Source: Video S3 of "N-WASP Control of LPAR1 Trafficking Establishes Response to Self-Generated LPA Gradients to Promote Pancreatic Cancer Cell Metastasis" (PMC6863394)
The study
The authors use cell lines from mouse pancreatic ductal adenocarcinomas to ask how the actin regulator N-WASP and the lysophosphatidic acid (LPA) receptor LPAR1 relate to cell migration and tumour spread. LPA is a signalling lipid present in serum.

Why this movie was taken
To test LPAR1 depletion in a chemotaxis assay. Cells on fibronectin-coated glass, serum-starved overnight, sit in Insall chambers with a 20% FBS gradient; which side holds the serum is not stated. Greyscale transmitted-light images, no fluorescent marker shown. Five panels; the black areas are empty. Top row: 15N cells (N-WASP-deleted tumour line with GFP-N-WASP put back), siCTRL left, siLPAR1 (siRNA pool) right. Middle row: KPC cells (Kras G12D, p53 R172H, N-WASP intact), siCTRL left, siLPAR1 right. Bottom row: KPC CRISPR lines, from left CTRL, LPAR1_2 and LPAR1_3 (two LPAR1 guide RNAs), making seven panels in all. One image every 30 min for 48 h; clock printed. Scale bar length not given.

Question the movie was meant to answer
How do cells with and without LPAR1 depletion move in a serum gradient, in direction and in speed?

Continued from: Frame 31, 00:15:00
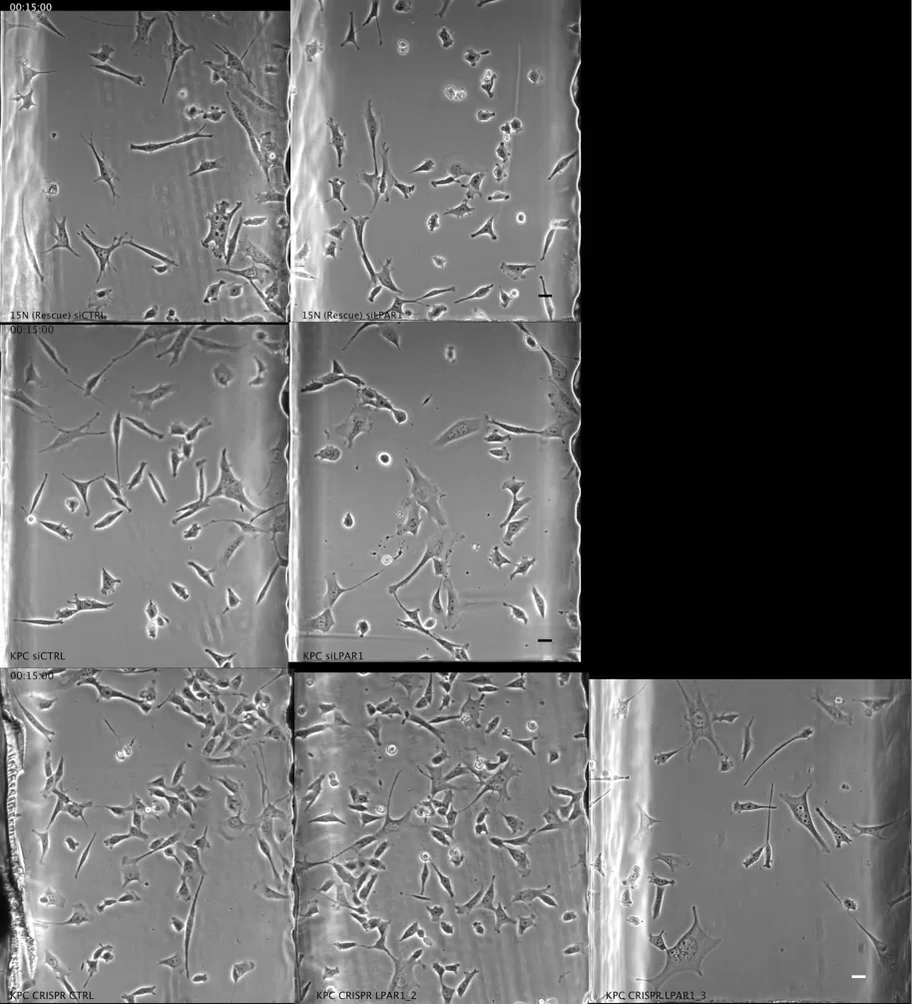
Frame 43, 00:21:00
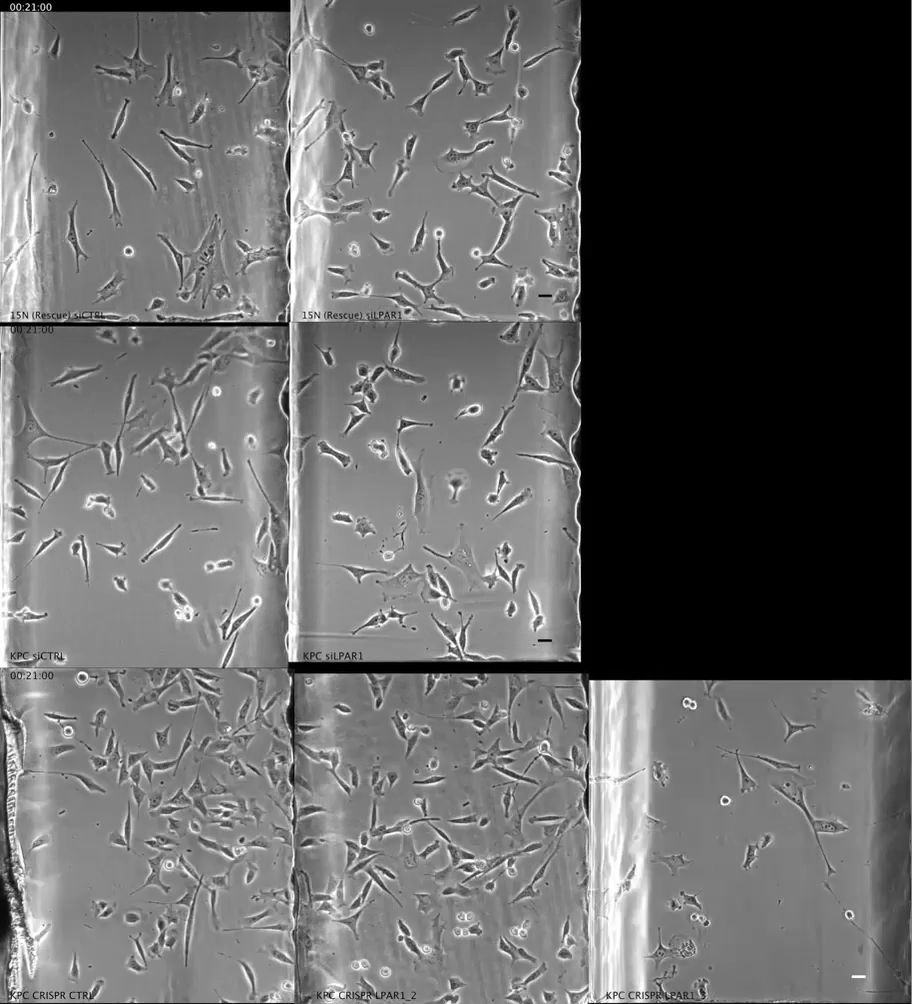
The KPC siCTRL cells now show the clearest steering: tracked cells drift toward one bridge edge by about 18% of their path, with 28 of 39 ending nearer that edge, while KPC siLPAR1 cells divide almost evenly (21 of 39). That fits chemotaxis weakened by LPAR1 loss, though one field cannot settle it. KPC CRISPR CTRL cells have thinned on one side of the bridge and become denser in the middle and opposite side, a possible bias to which division and dispersal also contribute.

In 15N siLPAR1, most of the compact cells have given way to spindles and branched cells, with a few still round. The spreading deficit was therefore temporary and no firm sign of receptor loss. Slow recovery from transfection or starvation is likely, and fading knockdown is possible.

In LPAR1_3, one cell travelled steadily away from its neighbour, trailing a long process, but parallel to the bridge edges rather than across the gradient. Depleted cells can evidently keep a front and rear.

LPAR1_2 contains several tight bright pairs, probably new divisions, and an LPAR1_3 sphere has just become a doublet. The broad, near-stationary LPAR1_3 cell collapsed at about 18 h and is now a swollen, granular disc that does not move, so it has probably died. In KPC siLPAR1, a sphere among fragments has not moved, consistent with death.

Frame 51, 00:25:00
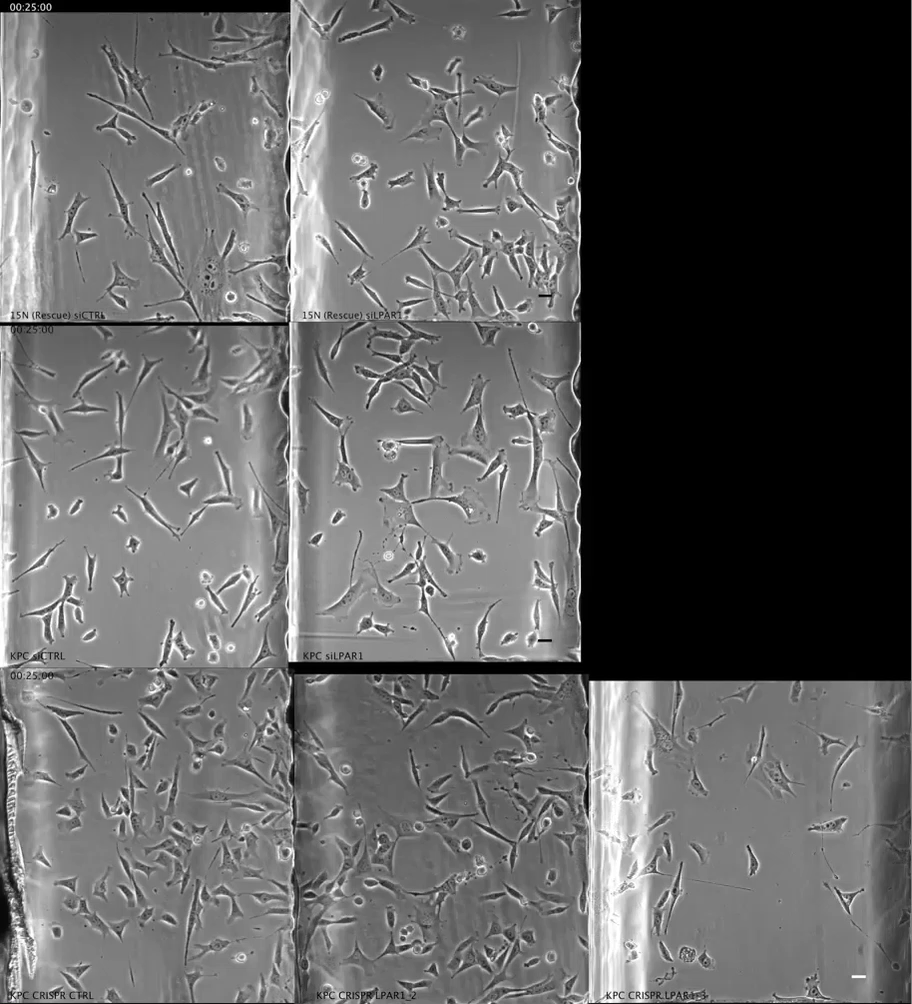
The KPC siCTRL cells are still drifting toward the same bridge edge, now by roughly a quarter of the path they travel, the strongest bias so far and what chemotaxis would produce. KPC siLPAR1 cells drift the same way about half as much. In 15N siLPAR1, spindles and branched cells have accumulated in one corner near a bridge edge, and tracked cells across the panel drift toward that side by about 17% of their path. Directed movement therefore probably contributes, with local division and entry from outside, so some steering persists after depletion or other receptors supply it.

The CRISPR control line's apparent bias has not held. KPC CRISPR CTRL cells have repopulated much of the side that had thinned, so my possible directional bias there at 21 h was more likely dispersal. LPAR1_3 cells have left the middle and now lie mostly near both bridge edges. That looks like scattering without a common direction, though with so few cells, entry from outside the field matters too.

In KPC siLPAR1, a cell with a broad lamella parted from a branched chain, so contacts remain weak, while the sphere among fragments still has not moved. An LPAR1_2 bundle of parallel spindles has broken up, leaving open ground, and clustered bright spheres suggest continuing division.

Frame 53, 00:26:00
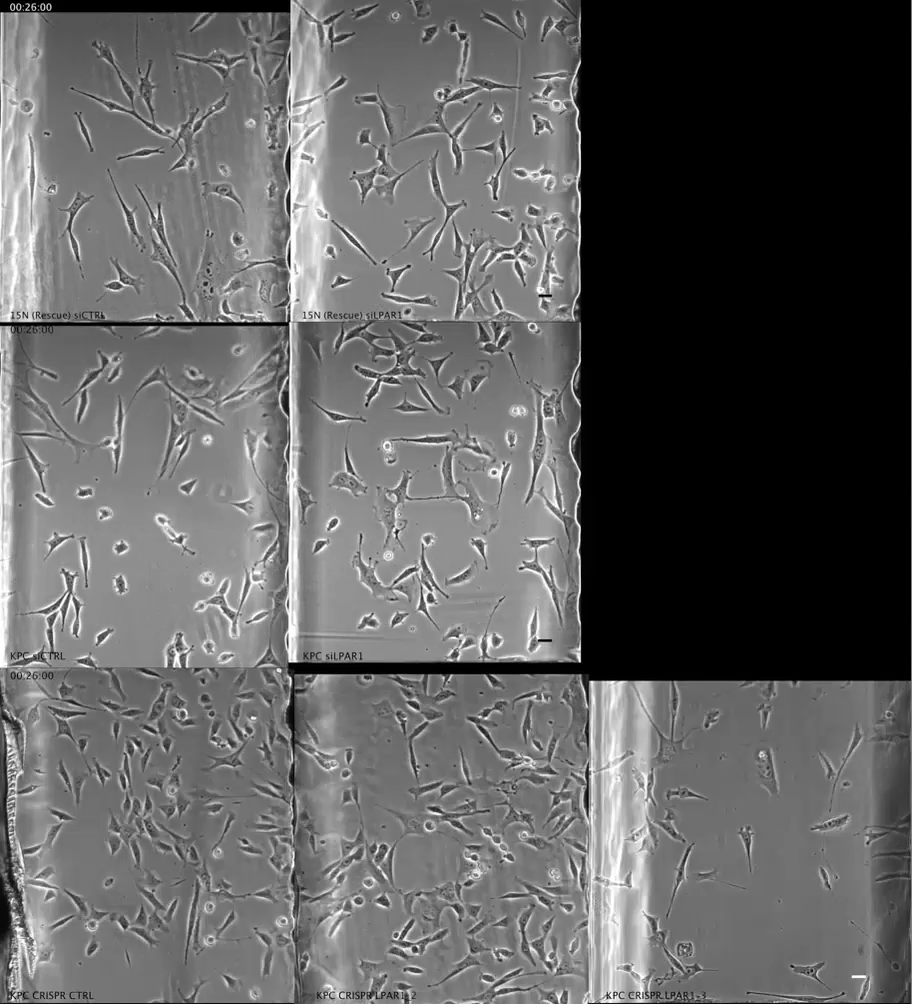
The cells are turning over protrusions, in place or over short distances, too briefly to judge any heading. In KPC siLPAR1, the long process trailing from the branched group shortened sharply within 30 minutes and stayed short. Its adhesions probably gave way under actomyosin tension, so tail retraction does not obviously need normal LPAR1 levels. The sphere among fragments remains inert.

LPAR1_3 cells reorient more than they travel: one near the bridge edge swung its long axis and stayed close to where it was, as expected if competing fronts replace each other.

The crowded corner of 15N siLPAR1 cells has already loosened into longer, more separated cells, so whatever gathered them there did not hold them together.

LPAR1_2 cells now include a short row of compact bright pairs where there were separate spheres, probably recent divisions. Cells around an open patch hold smooth, curved edges, perhaps thin processes under tension. One hour cannot settle whether speed differs.

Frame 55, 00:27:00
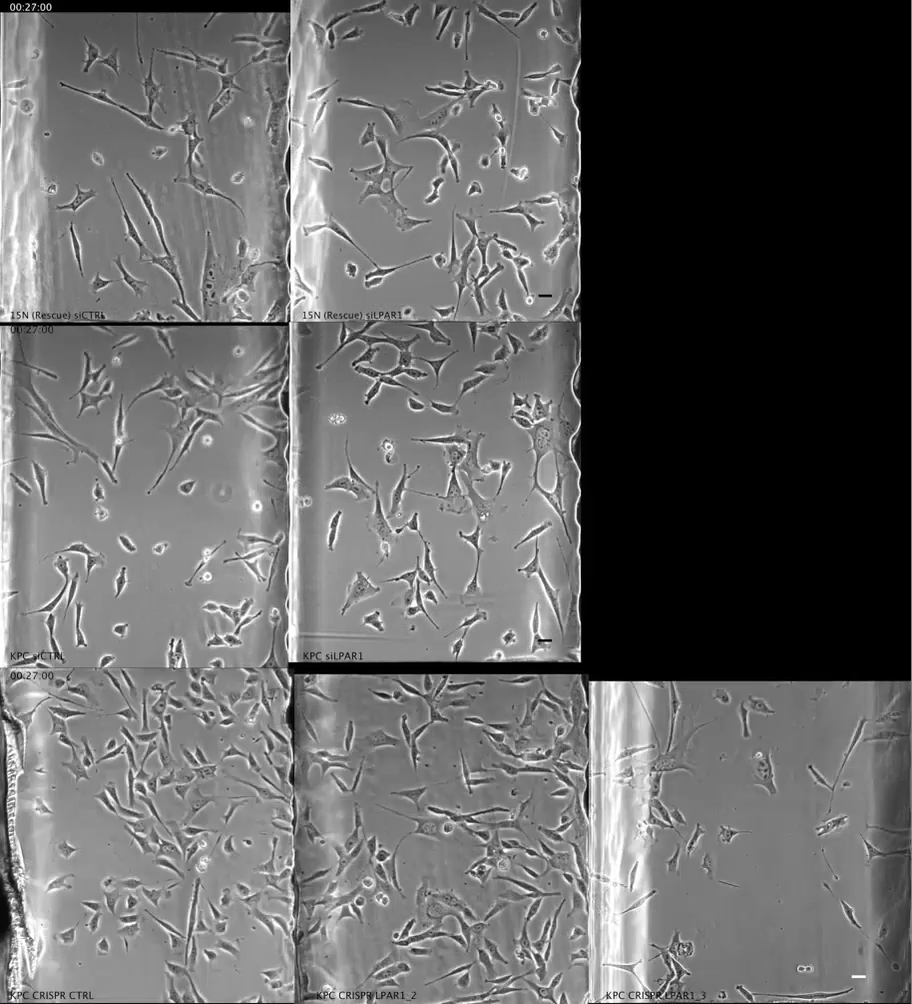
The tumour cells are cycling through division and respreading while their protrusions turn over, still without a visible common heading over this hour. The clearest event is in LPAR1_3: near the lower end of the bridge, a flat, branched cell became a sphere within 30 minutes and two equal spheres by 27 h, nearly in place. That adds to the divisions already seen in this line, so targeting LPAR1 does not prevent mitosis.

In LPAR1_2, the row of bright pairs has given way to flattened spindles, as expected if those were daughters rebuilding adhesions.

Some 15N controls have gone the other way: two isolated spindles are apparently now small, rounded cells, probably entering mitosis or losing adhesion. Several 15N siLPAR1 cells are also compact again, so rounding is not specific to depletion.

KPC CRISPR CTRL cells now form an oblique band of roughly parallel spindles. Contact with neighbours probably aligns them, but a shared axis is not a shared direction of travel.

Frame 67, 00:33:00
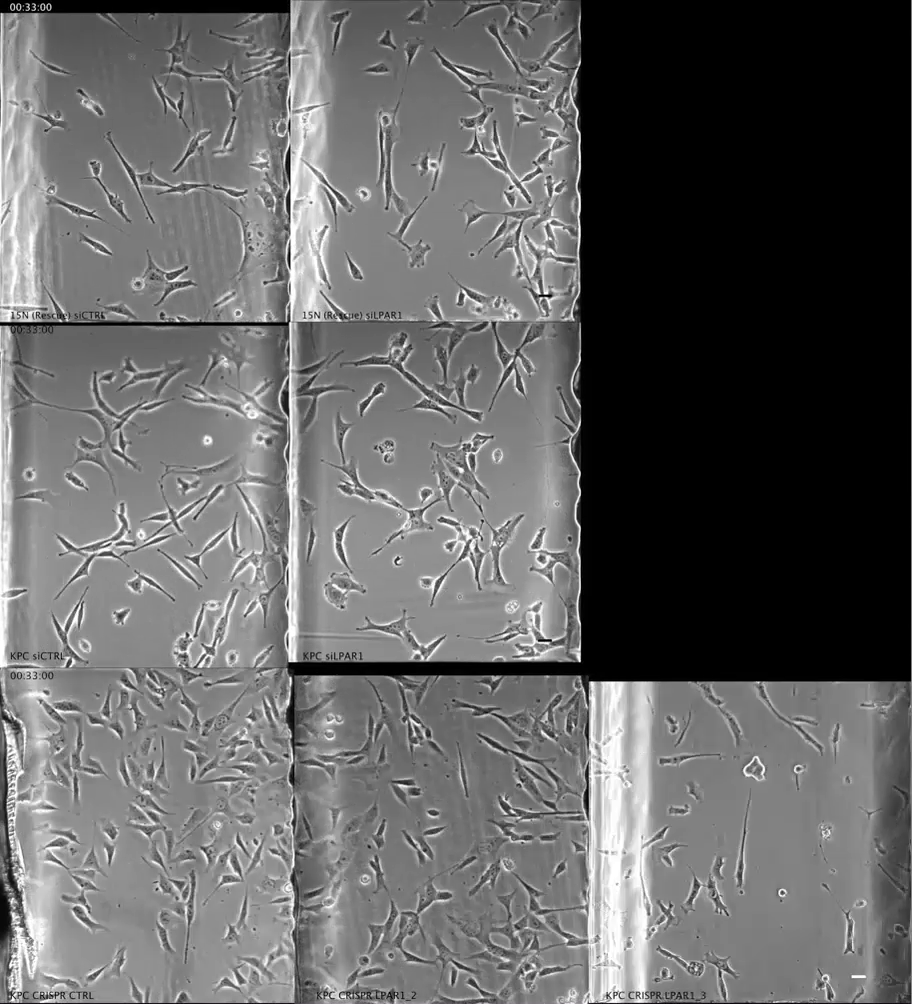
The LPAR1-depleted cells are still travelling, and 15N siLPAR1 cells have redistributed: the group around mid-bridge has largely gone, leaving a few spindles there while elongated and branched cells crowd the opposite half. Tracked cells show no clear net drift over these six hours, so division and entry from outside probably account for much of the crowding. KPC siCTRL drift has also fallen to a level I cannot tell from zero. These cells have mostly filled previously open ground as oblique spindles, suggesting dispersal and contact alignment more than a common heading. The oblique band in KPC CRISPR CTRL has dissolved, so it was another temporary alignment.

In LPAR1_3, the broad cell near the bridge edge appears to have moved inward while a long thread still held it to the edge. The thread was gone by 32 h, probably because rear adhesions lagged behind the advancing body and then gave way. Nearby, a lobed, refractile cell has stayed rounded for about two hours without clear daughters, so delayed mitosis or sustained contraction and blebbing are both possible.

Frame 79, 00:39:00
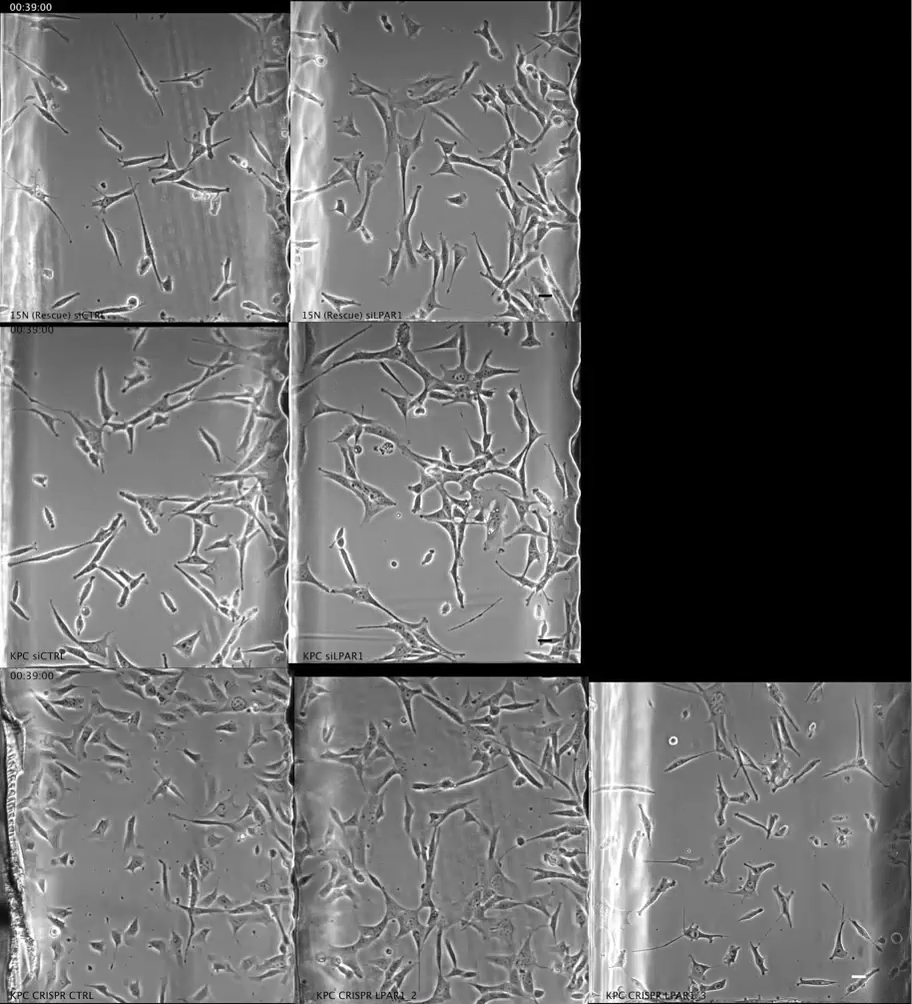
The LPAR1-depleted cells are linking into networks while still moving, so contact is reshaping these populations more than the serum gradient. In KPC siLPAR1, separate mid-bridge cells have gradually joined into a branched mesh. Near one bridge edge, a broad cell stretched into a long spindle bridging its neighbours, probably as it crawled while still adhering to them. LPAR1_2 cells have similarly drawn out around open patches, with tension probably keeping the curved edges smooth. KPC siCTRL cells also form chains, so linking is not specific to depletion.

The KPC controls have resumed their drift, moving toward the bridge edge they favoured earlier by about 18% of their path and crowding there; KPC siLPAR1 cells show at most a slight bias. KPC CRISPR CTRL cells have thinned across the middle and one end of the field but remain along both bridge edges, which fits dispersal better than a shared heading. 15N siLPAR1 cells have repopulated the emptied half while the opposite side stays crowded, without net drift.

LPAR1_3 has become denser, through division or entry. Its lobed cell blebbed into a tight refractile cluster by 34:30–35 h; spread cells then emerged beside a remaining sphere, which had flattened by 39 h. That favours delayed, perhaps abnormal, division, although neighbours may have joined it.

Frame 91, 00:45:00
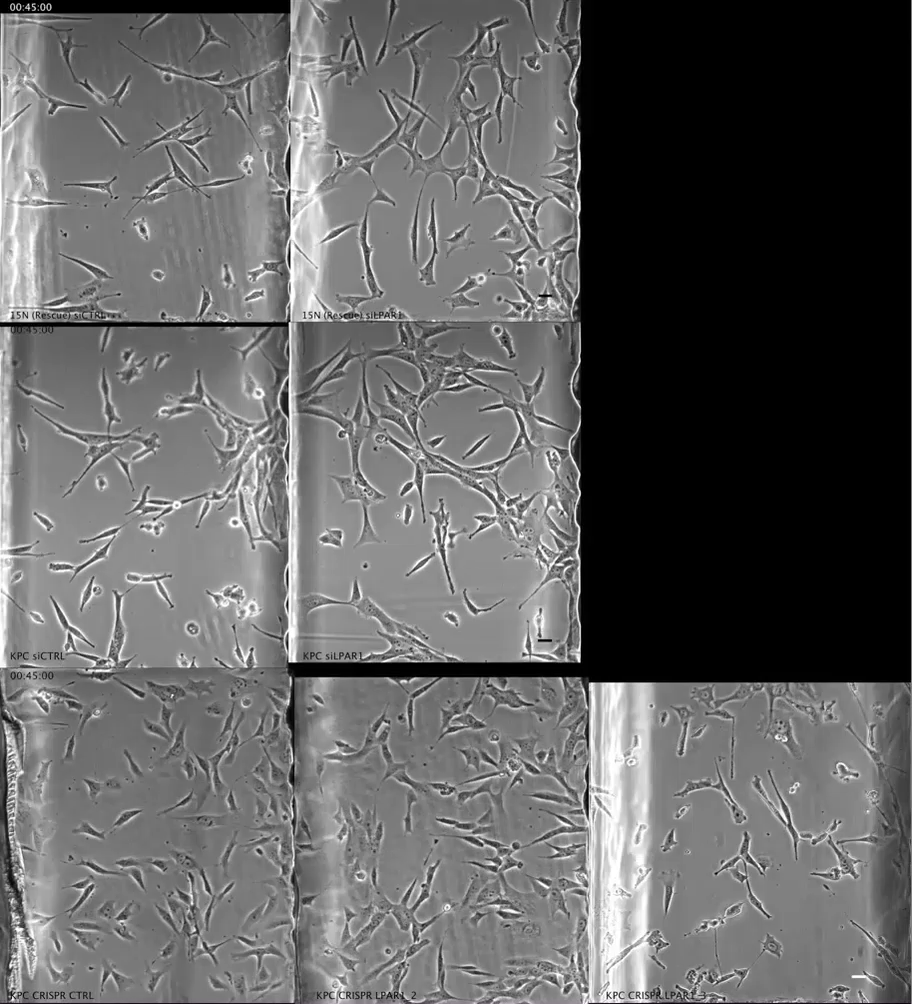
The tumour cells are pulling their contacts into cords and bundles as well as migrating. KPC siCTRL cells have packed into a dense bundle of long spindles beside the bridge edge they had been drifting toward, through arrival, local division or both. In KPC siLPAR1, the mid-bridge mesh has condensed over six hours into a thick oblique strand and a curved arm around open ground, probably because contracting, still-adherent cells draw neighbours into line. 15N siLPAR1 cells have likewise formed branched chains across the bridge, while 15N controls stay mostly separate spindles. Higher cell density could explain that difference without any effect of LPAR1.

Contacts in KPC siCTRL remain breakable: one cell stretched into a long spindle reaching a branched neighbour by 41–42 h, then shortened and apparently let go. Near the opposite bridge edge, controls rounded up by 40 h and have stayed a lumpy, refractile clump since, too long for one mitosis; successive divisions, detachment or death are possible.

KPC CRISPR CTRL cells have partly refilled the middle, so the thinning at 39 h is easing. Drift has faded in KPC siCTRL, and cells in both KPC siRNA panels now move more slowly than earlier, as expected once neighbours hold them.

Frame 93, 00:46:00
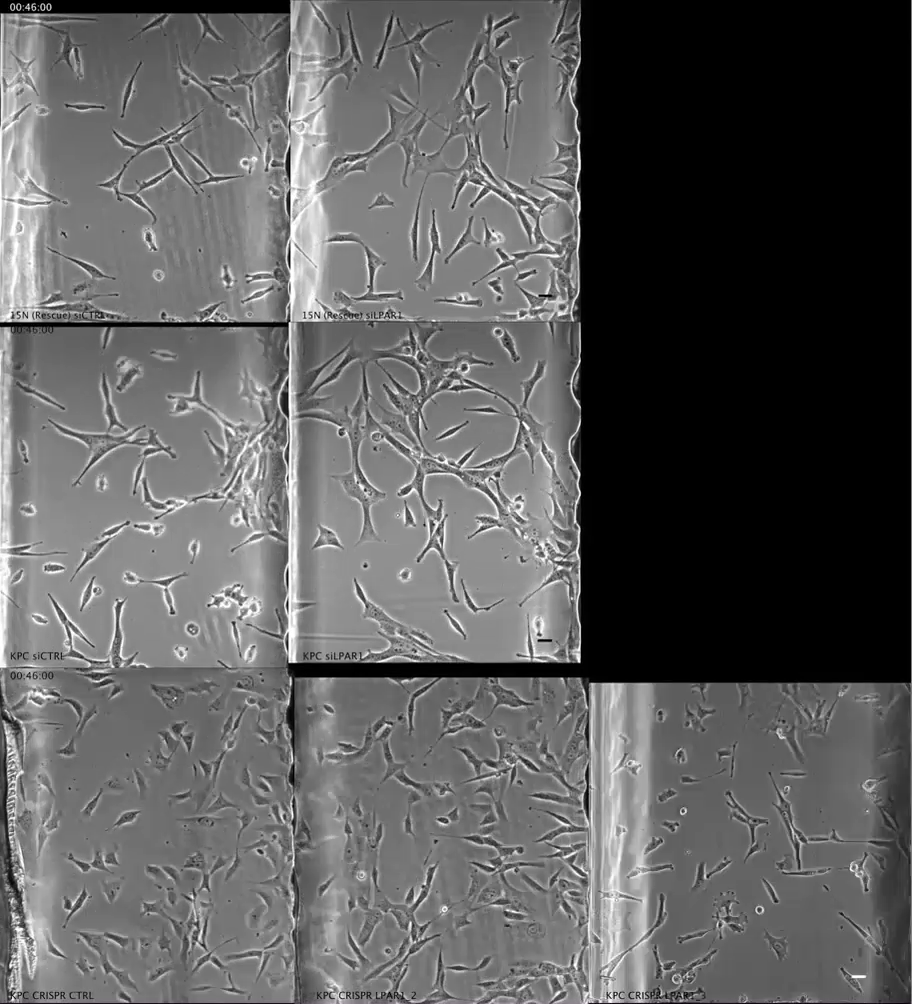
The tumour cells are still pulling contacts into linked structures, now in controls too. 15N siCTRL spindles have met and joined in a branched, end-to-end group around open ground, so my contrast between separate 15N controls and chained depleted cells was too strong. Linking probably reflects chance contact and local density more than LPAR1 loss.

In KPC siLPAR1, a thin, curved strand now nearly closes a smooth-edged ring beside the thick cord, and spindles below have become linked to it, as expected of adherent cells under shared contractile tension.

LPAR1_3 contacts change faster. A branched cell group has gained a long, straight process toward one bridge edge, while other spindles nearby have separated or reoriented. Near the bottom of the bridge, where small refractile cells lay an hour ago, a cell or cluster is surrounded by bleb-like dots. That may be apoptosis, though retraction during rounding could look similar. No panel shows a common heading.

